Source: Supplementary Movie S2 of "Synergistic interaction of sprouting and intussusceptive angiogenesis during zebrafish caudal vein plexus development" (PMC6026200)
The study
The authors film the caudal vein plexus, a venous network in the tail, in living embryos between 24 and 42 hours post fertilization (hpf). They ask how its vessels grow and remodel, and how this relates to blood flow, using live imaging, electron microscopy, flow simulation, and drugs or morpholinos that alter flow.

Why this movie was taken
It follows a perfused region of the plexus at high magnification in an embryo without flow-altering treatment, at several ages between 34 and 40 hpf. The line is Tg(fli1a:eGFP)y7, in which green marks endothelial cells. The orange-red signal is not explained in the text. Blood flow was recorded as real-time video on a fluorescence stereomicroscope. Title cards separate the clips and give the age (the first says 34 hpf); their wording carries the authors' interpretation. The arrow marks a site chosen by the authors. In still images they counted dark holes in the green of about 2.5 µm or less as tissue pillars crossing the lumen, and larger holes as meshes. No scale bar is visible in the frames supplied.

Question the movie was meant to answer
Does the vessel structure at the chosen sites change with age, and how do blood cells move around them?

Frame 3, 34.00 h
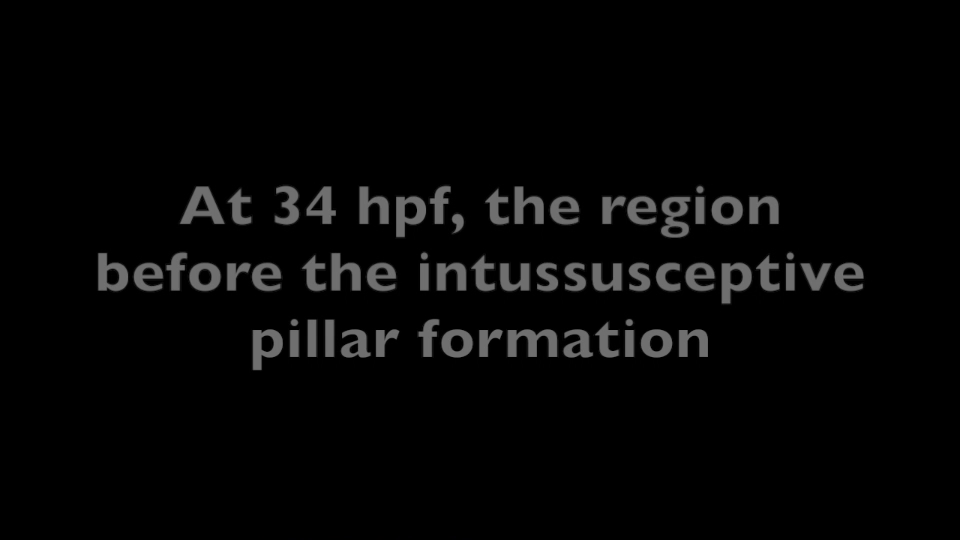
The caudal vein plexus is a young venous network in the ventral tail of the zebrafish embryo, and at this age it is both carrying blood and still being built. Blood driven by the heart runs tailward in the caudal artery, turns, and drains back toward the heart through the plexus channels. Thin endothelial cells, reported here by fli1a:eGFP, line these channels and surround avascular gaps, the meshes. From other work, the plexus first expands by sprouting from the caudal vein, and its endothelium senses shear stress and pressure from the passing blood. In intussusception, a vessel is instead divided from within: endothelial walls push into the lumen and meet, forming a slender tissue pillar that blood must pass around. Pillars that widen or merge can become meshes and split one channel into two. The movie will test whether such a structure appears at a chosen perfused site between 34 and 40 hpf, and how blood cells travel around it.

No tissue is visible yet. The opening card gives the age as 34 hpf and calls this the region "before the intussusceptive pillar formation", so an undivided lumen is the authors' claim, still to be checked against the vessel and its flow.

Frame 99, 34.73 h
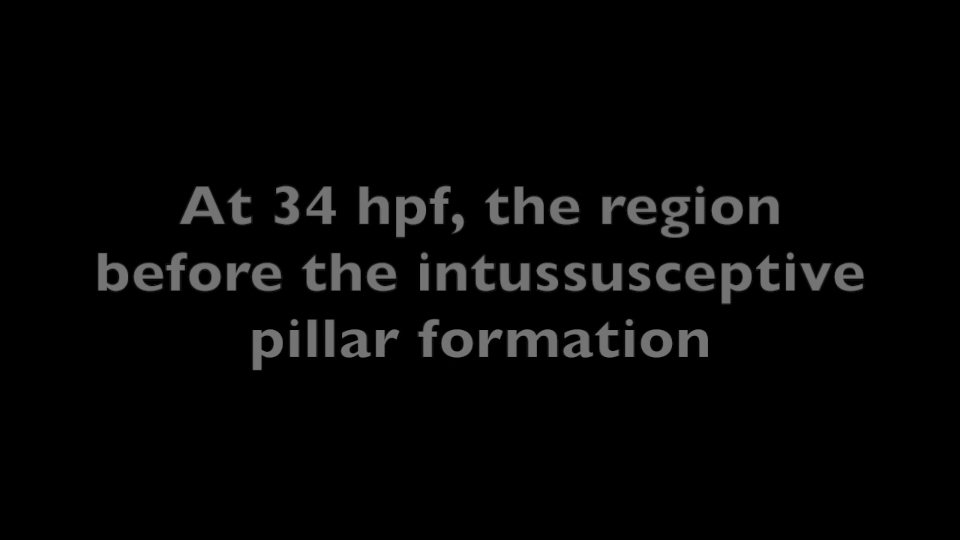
The plexus has not come into view yet: the same title card is still showing, so this interval says nothing about its endothelium or its blood flow. The embryo should still be taken as 34 hpf, the age on the card. The later time label comes from the frame number and does not show that the vessel has aged by three quarters of an hour.

The 34 hpf clip will serve as the baseline. If the lumen at the chosen site is truly undivided, the fli1a:eGFP endothelium should show no small gap there, and blood cells should cross the spot without parting around it. A gap already present, or cells that consistently split there, would weaken the authors' "before" label, because a pillar or small mesh might then already exist.

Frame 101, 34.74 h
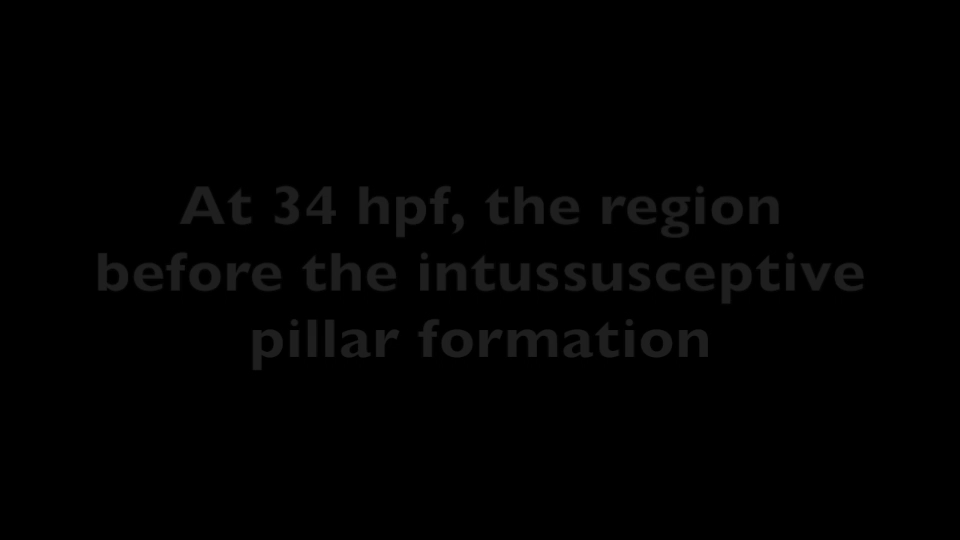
The plexus is still out of view: only the 34 hpf title card is present, and it is fading out, so the endothelium and its blood flow remain unobserved and nothing can be said about a change in either. The embryo's age stays at 34 hpf.

Because flow is filmed in real time, the coming clip will probably span only seconds. That is long enough to follow individual blood cells through the channels and perhaps see the pulse of the heartbeat, but probably too short for endothelial cells to build a pillar, which should take minutes to hours. Any remodelling will therefore have to be inferred by comparing clips of different ages, and that comparison depends on recognising the same vessel by its neighbouring meshes and branch points.

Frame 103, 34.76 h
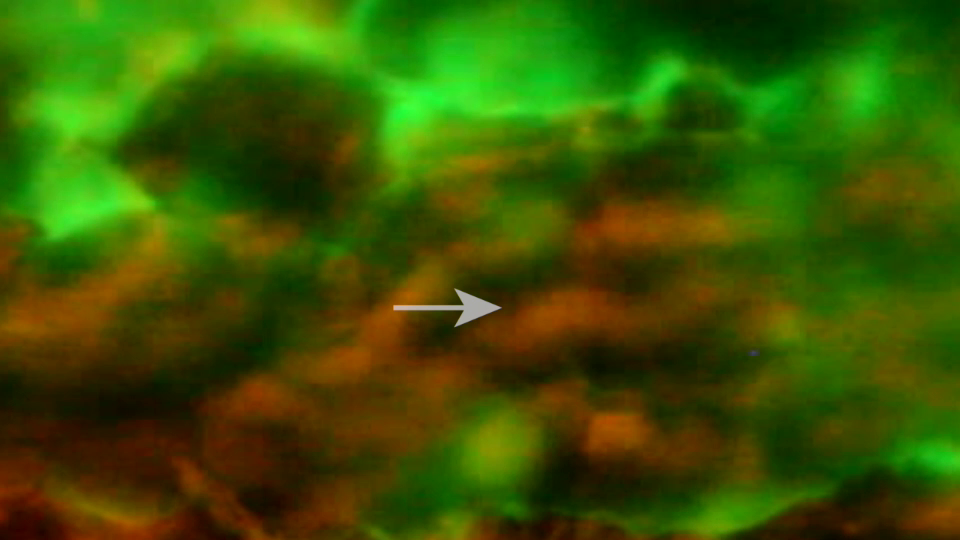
The plexus is now in view at 34 hpf, and a broad venous channel at the arrowed site appears to be carrying blood. Bright fli1a:eGFP endothelium borders the channel on both sides. Along one wall it wraps around a large rounded gap, probably a mesh, and a much smaller one further along; both are useful landmarks for the later clips. The second signal fills the lumen as soft, elongated patches lying mostly along the channel. These are probably red blood cells smeared by moving during the exposure, although the label is unexplained and one frame cannot give their direction.

At the arrow tip no dark hole is clearly ringed by endothelium, which fits the authors' "before" label. The dark spaces between patches there are probably cell-free plasma. A pillar of about 2.5 µm could still be hidden by blur and overlying cells, so whether successive cells cross this spot undeflected is the better test.

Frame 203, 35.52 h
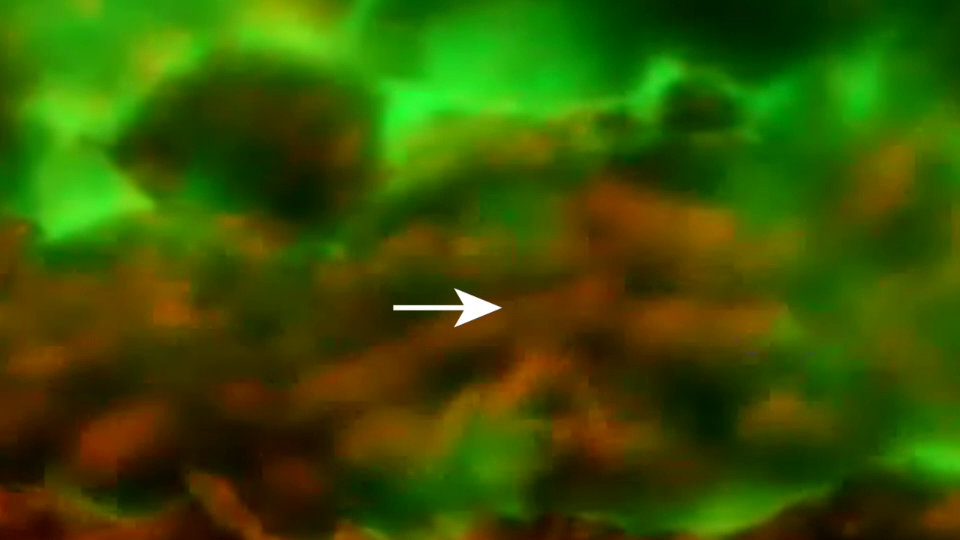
Blood cells stream through the arrowed channel from the large mesh toward the small gap, while its endothelium stays in place, as expected over what is probably only seconds of real time at 34 hpf. As a group the cell patches shift that way from one moment to the next, so the flow has a clear direction, although each cell travels too far between frames to be followed singly. The fli1a:eGFP walls, the large mesh and the small gap hold their outlines. Patches repeatedly cross the arrow tip, at one moment as a long oblique streak, which supports an open lumen there.

Farther downstream and toward the outer wall, one spot stays poor in cells: its second signal averages only about half that of the lumen around it. No endothelial rim marks it, so it may be a thin or slow part of the lumen, but an out-of-focus pillar could also do this.

Two soft endothelial patches flank the arrowed path. The one nearer the outer wall persists, whereas the opposite one changes in brightness as blood cells pass. They may be out-of-focus wall or tissue projecting into the lumen, and should be checked in the later clips.

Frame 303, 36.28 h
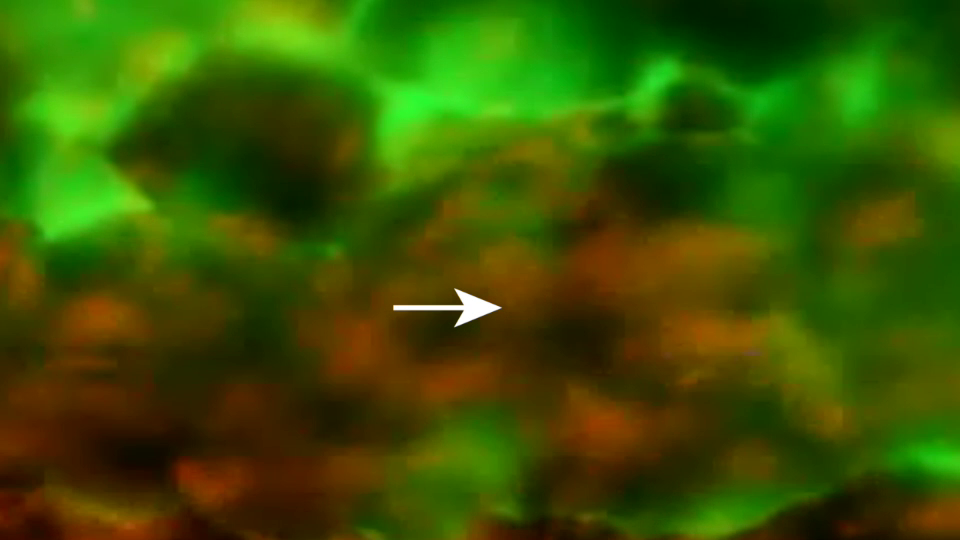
The 34 hpf channel remains perfused and shows no lasting structural change; no new age card has appeared, so this is still the same short baseline recording. The cell-poor spot downstream of the arrow tip is the most informative feature. Blood-cell patches cover it now and then, including one long streak running along the channel, but it reopens in the same place, and its second signal still averages only about three-fifths of the surrounding lumen's. Plasma gaps carried along between cells should drift downstream, so a spot that keeps its place means that fewer cells take that path. Either the lumen is thin or slow there, or something at another depth turns cells aside. A solid pillar in sharp focus should keep cells out entirely and show an endothelial rim, and neither is seen, so a slender pillar is not shown but is not excluded.

The endothelial patch nearer the outer wall stays fixed while cells seem to pass over or under it, making wall or a projection plausible. The opposite patch keeps varying in shape and brightness.

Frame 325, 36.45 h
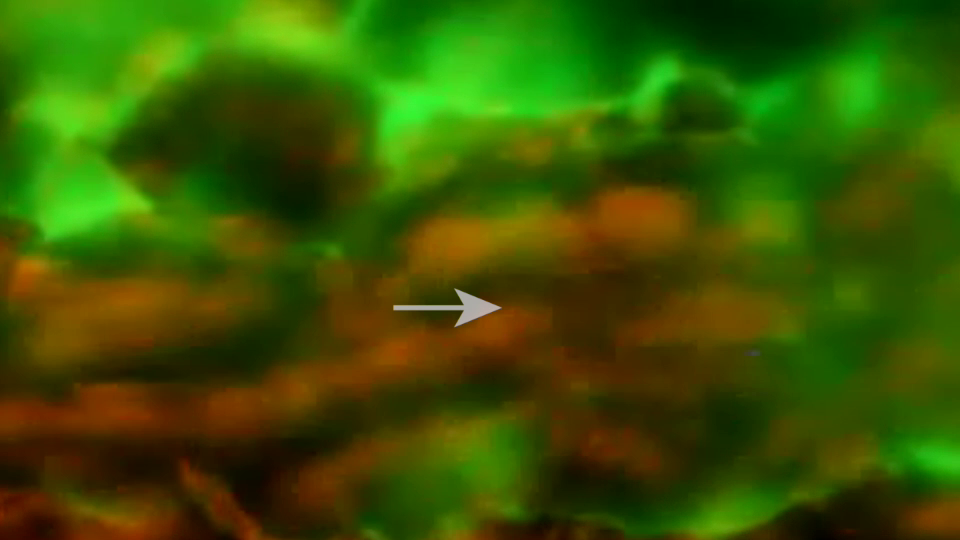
The channel at 34 hpf is still perfused and shows no endothelial division in these frames, and the fading arrow suggests this baseline clip is ending. Blood cells form a long streak across the arrow tip at one moment and an arched one just above it at the next, so the tip itself is open. The cell-poor spot beyond it is covered at the end, but only briefly: over the whole clip it keeps its place and carries a strong blood-cell signal in only about one image in seven, against most images elsewhere in the channel. That weakens a simple reading as passing plasma and leaves room for a hidden pillar or fold, or for a thin part of the lumen.

The cell patches alternate between sharper and more drawn-out with a regular rhythm, about 21 cycles over the clip, on both sides of the large mesh's lower edge but not in the fixed wall. This fits the heartbeat speeding and slowing the cells, although playback speed is not given, so no heart rate follows.

The endothelial patch near the outer wall stays put. The opposite one recurs in about the same place before cells partly veil it, so its variation may be masking by blood rather than tissue movement.

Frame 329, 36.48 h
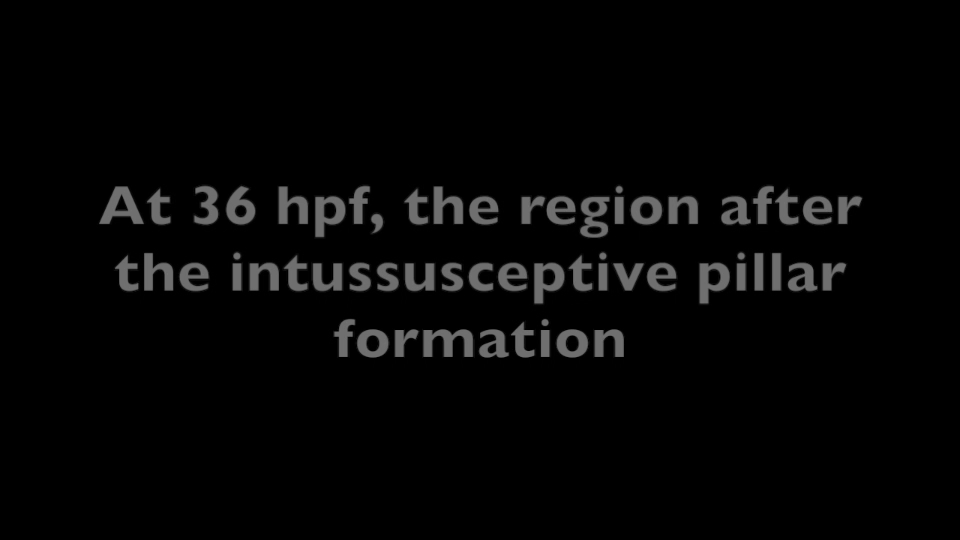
The plexus has now had about two hours of development off camera: the new card puts the embryo at 36 hpf and calls this the region "after the intussusceptive pillar formation". No endothelium or blood is visible yet, so the pillar is still the authors' claim, and any building of it happened between clips. Two hours is probably long enough for endothelial cells to reshape a lumen, unlike the seconds of each recording.

If the vessel was split from within, a small gap edged by fli1a:eGFP should stay fixed in the former lumen while blood cells pass on both sides. A gap alone would not show how it arose: sprouts joining across the channel, or neighbouring vessels fusing around a bit of tissue, could leave the same shape. The large mesh and its small neighbour should help confirm it is the same site, if they have not themselves remodelled.

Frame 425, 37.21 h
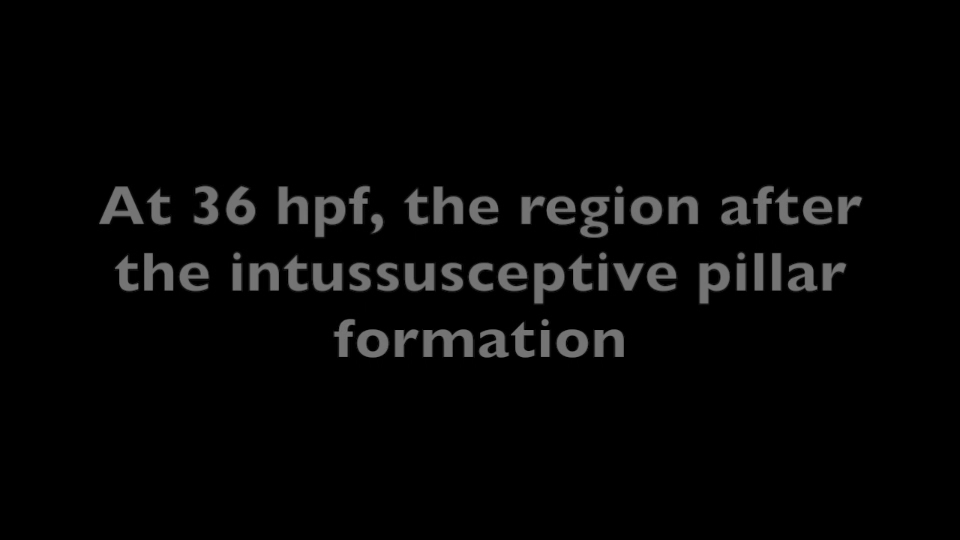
The plexus is still out of view while the 36 hpf card brightens and fades, so this interval shows nothing new about its endothelium or blood flow. The embryo should still be taken as 36 hpf, despite the later time label.

Blood cells could offer a rough size check in the coming clip. A pillar of about 2.5 µm should look clearly narrower than a red blood cell, which in zebrafish embryos is known to be several micrometres across, whereas a gap as wide as a cell or wider would be better called a small mesh. Motion smear lengthens the cells along the flow, so their width across it is the safer ruler. A true obstacle should also disturb flow: cells would probably slow or pause where the stream meets its upstream face, then slip past on one side or the other.

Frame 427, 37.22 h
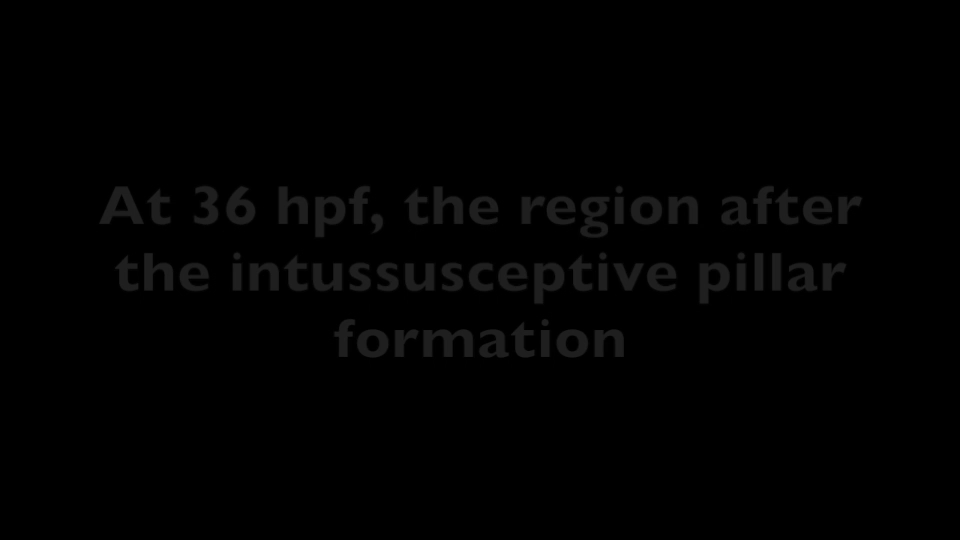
The plexus is still out of view at 36 hpf: only the last of the title card remains, so neither the endothelium nor its blood flow can be judged, and the authors' pillar is still a claim.

The two soft endothelial patches seen on either side of the arrowed path at 34 hpf now offer a specific prediction. If they were opposing walls beginning to push into the lumen, the new gap should lie on the line between them, with fli1a:eGFP endothelium linking it to both sides or closely ringing it. If they were only out-of-focus wall, the gap could appear anywhere in the channel, or they could look unchanged. Because the two hours in between were not filmed, even a good match would be consistent with intussusception without showing the walls meet.

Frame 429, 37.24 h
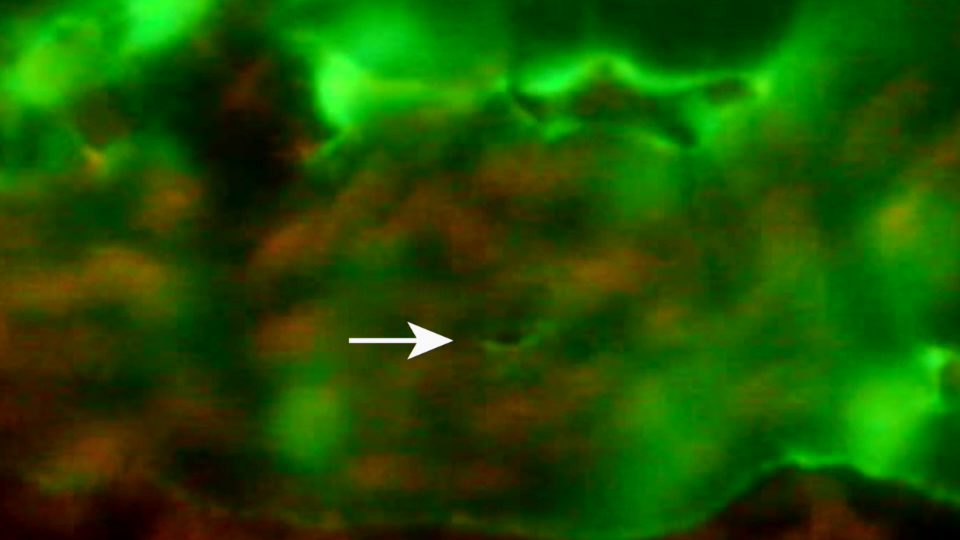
The plexus is back in view at 36 hpf, and its endothelium now seems to include a tiny structure inside the perfused channel. Just beyond the arrow tip, a thin, curved fli1a:eGFP edge cups a small dark spot well away from both side walls; no such edge was evident at 34 hpf. The spot is roughly half as wide as a blood-cell patch, which fits a slender pillar better than a mesh. The edge is crisper than the smeared cells, as expected of fixed tissue, but one frame cannot show that it stays put or that cells part around it.

Matching the walls of the two clips places this structure not at the 34 hpf arrow tip but close to the cell-poor spot beyond it. The match is only moderate, because the large mesh and the wall gap also look different, but it means the structure may already have been there out of focus, and the walls are slightly sharper now. My earlier prediction of links to the two lateral patches was too strict: a pillar seen end-on would join the near and far walls, so its connections would lie along the viewing direction. Its origin by intussusception remains an inference.

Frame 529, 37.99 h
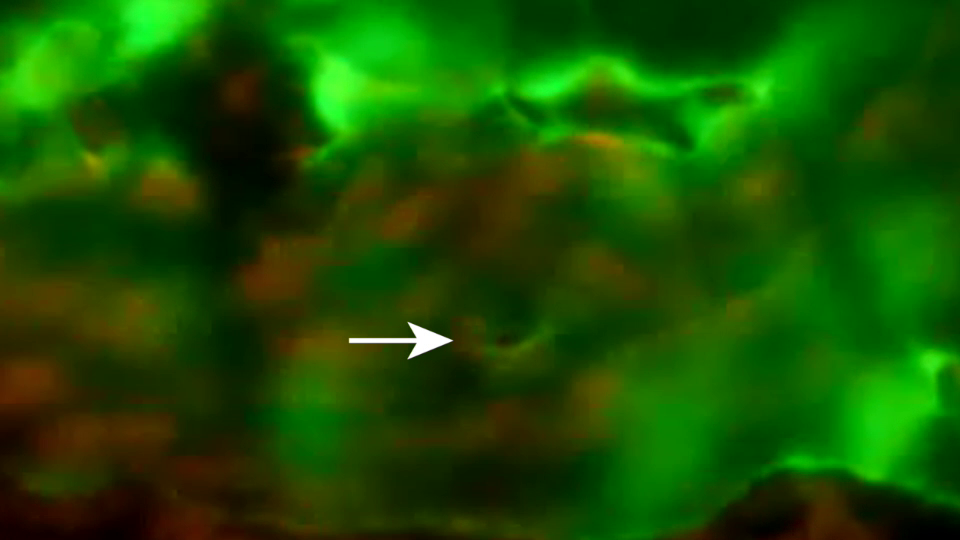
The small structure in the 36 hpf channel behaves like fixed endothelial tissue standing in the flow. Its dark centre and the fli1a:eGFP edge cupping it stay just beyond the arrow tip while the blood-cell patches around them take up different positions. The clip first flips between two blood-cell arrangements and then cycles through five others, repeating each exactly, so persistence rests on about seven distinct moments and the long run adds nothing more.

Blood cells lie on both sides of the spot, and some patches touch or overlap its edge, but none clearly fills its centre. The second signal in the centre is well below its surroundings in only two or three of these moments and near average in the others, so exclusion of cells is suggested rather than shown. This fits a slender pillar partly veiled by cells above or below it. Unlike the cell-poor spot at 34 hpf, it has an endothelial edge. There is no sign of it growing within these seconds, and a fold or pit in the near or far wall, with cells passing at another depth, remains possible.

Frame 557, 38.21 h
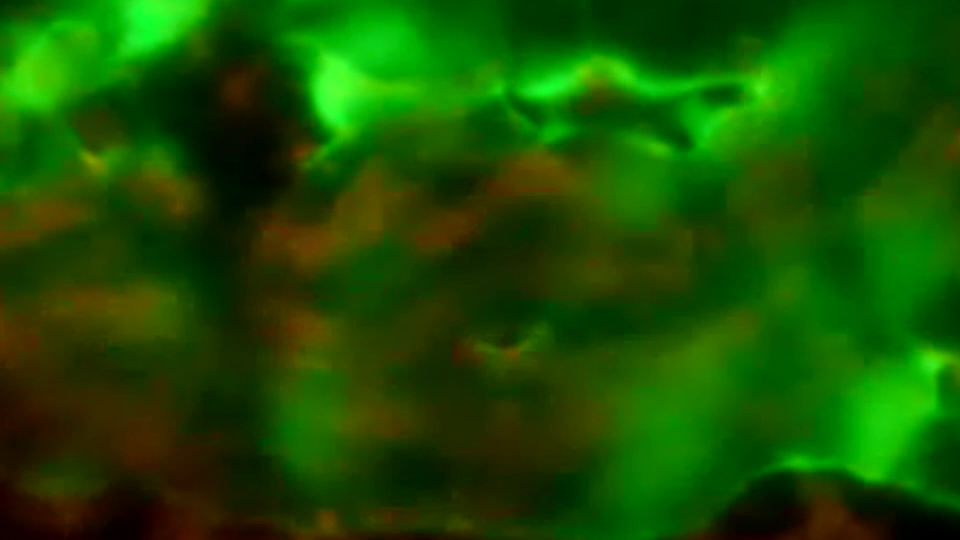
The 36 hpf channel stays perfused around the small structure, which does not visibly change. Its fli1a:eGFP edge keeps cupping the dark centre while blood-cell patches take up different positions on both sides. In one arrangement a patch abuts the end of the cup and another runs along its rim, yet the endothelial label marks the same small hollow, as expected of tissue fixed in the stream.

The same five blood-cell arrangements keep returning exactly, far too precisely for new cells passing, so a very short recording is being replayed. These repeats add no evidence of persistence and cannot reveal heartbeat timing, and the cells do not shift coherently enough between the five moments to give a flow direction at this age.

The endothelial edge is strong mainly on the side toward the outer wall and only faint opposite, so a complete ring has not been shown. A pillar seen slightly obliquely could look like this, but so could a wall fold. The arrow has now gone, suggesting this clip is ending.

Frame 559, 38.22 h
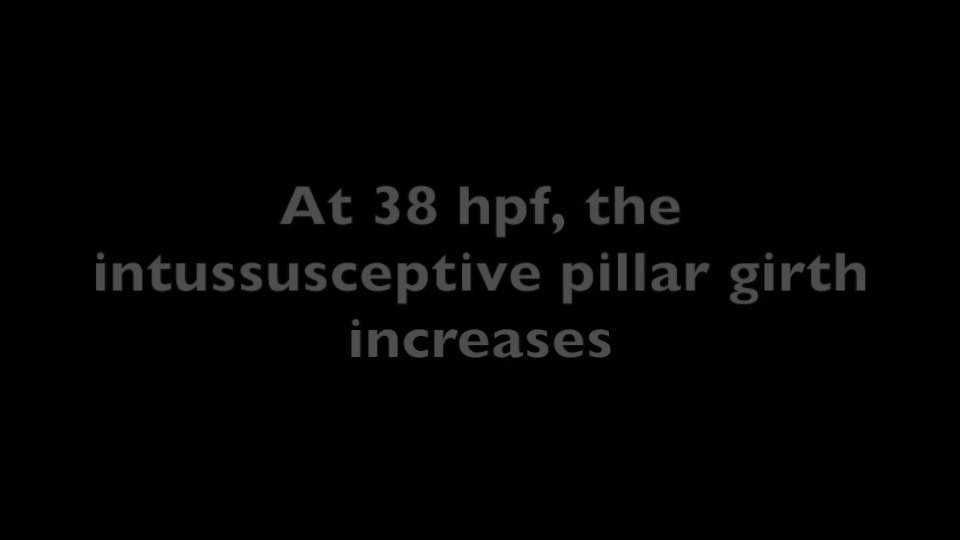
The plexus has developed off camera for about another two hours: the new card gives 38 hpf and says the pillar's girth increases, but no endothelium or blood is visible yet to check this.

In other tissues, a new pillar widens as its endothelial core opens and matrix and supporting cells move in. In this young plexus, where mural cells are probably scarce, endothelial rearrangement and entry of surrounding tissue are more likely. Slow flow just upstream and downstream of the obstacle could also favour growth there, stretching it along the stream.

Real widening should enlarge the dark centre relative to both the nearby meshes and the width of a blood cell, with fli1a:eGFP endothelium bordering more of it and cells leaving a wider empty zone. A change of focus could mimic this, because a pillar probably flares where it joins the vessel walls. A fuller endothelial ring would also weaken the wall-fold alternative.

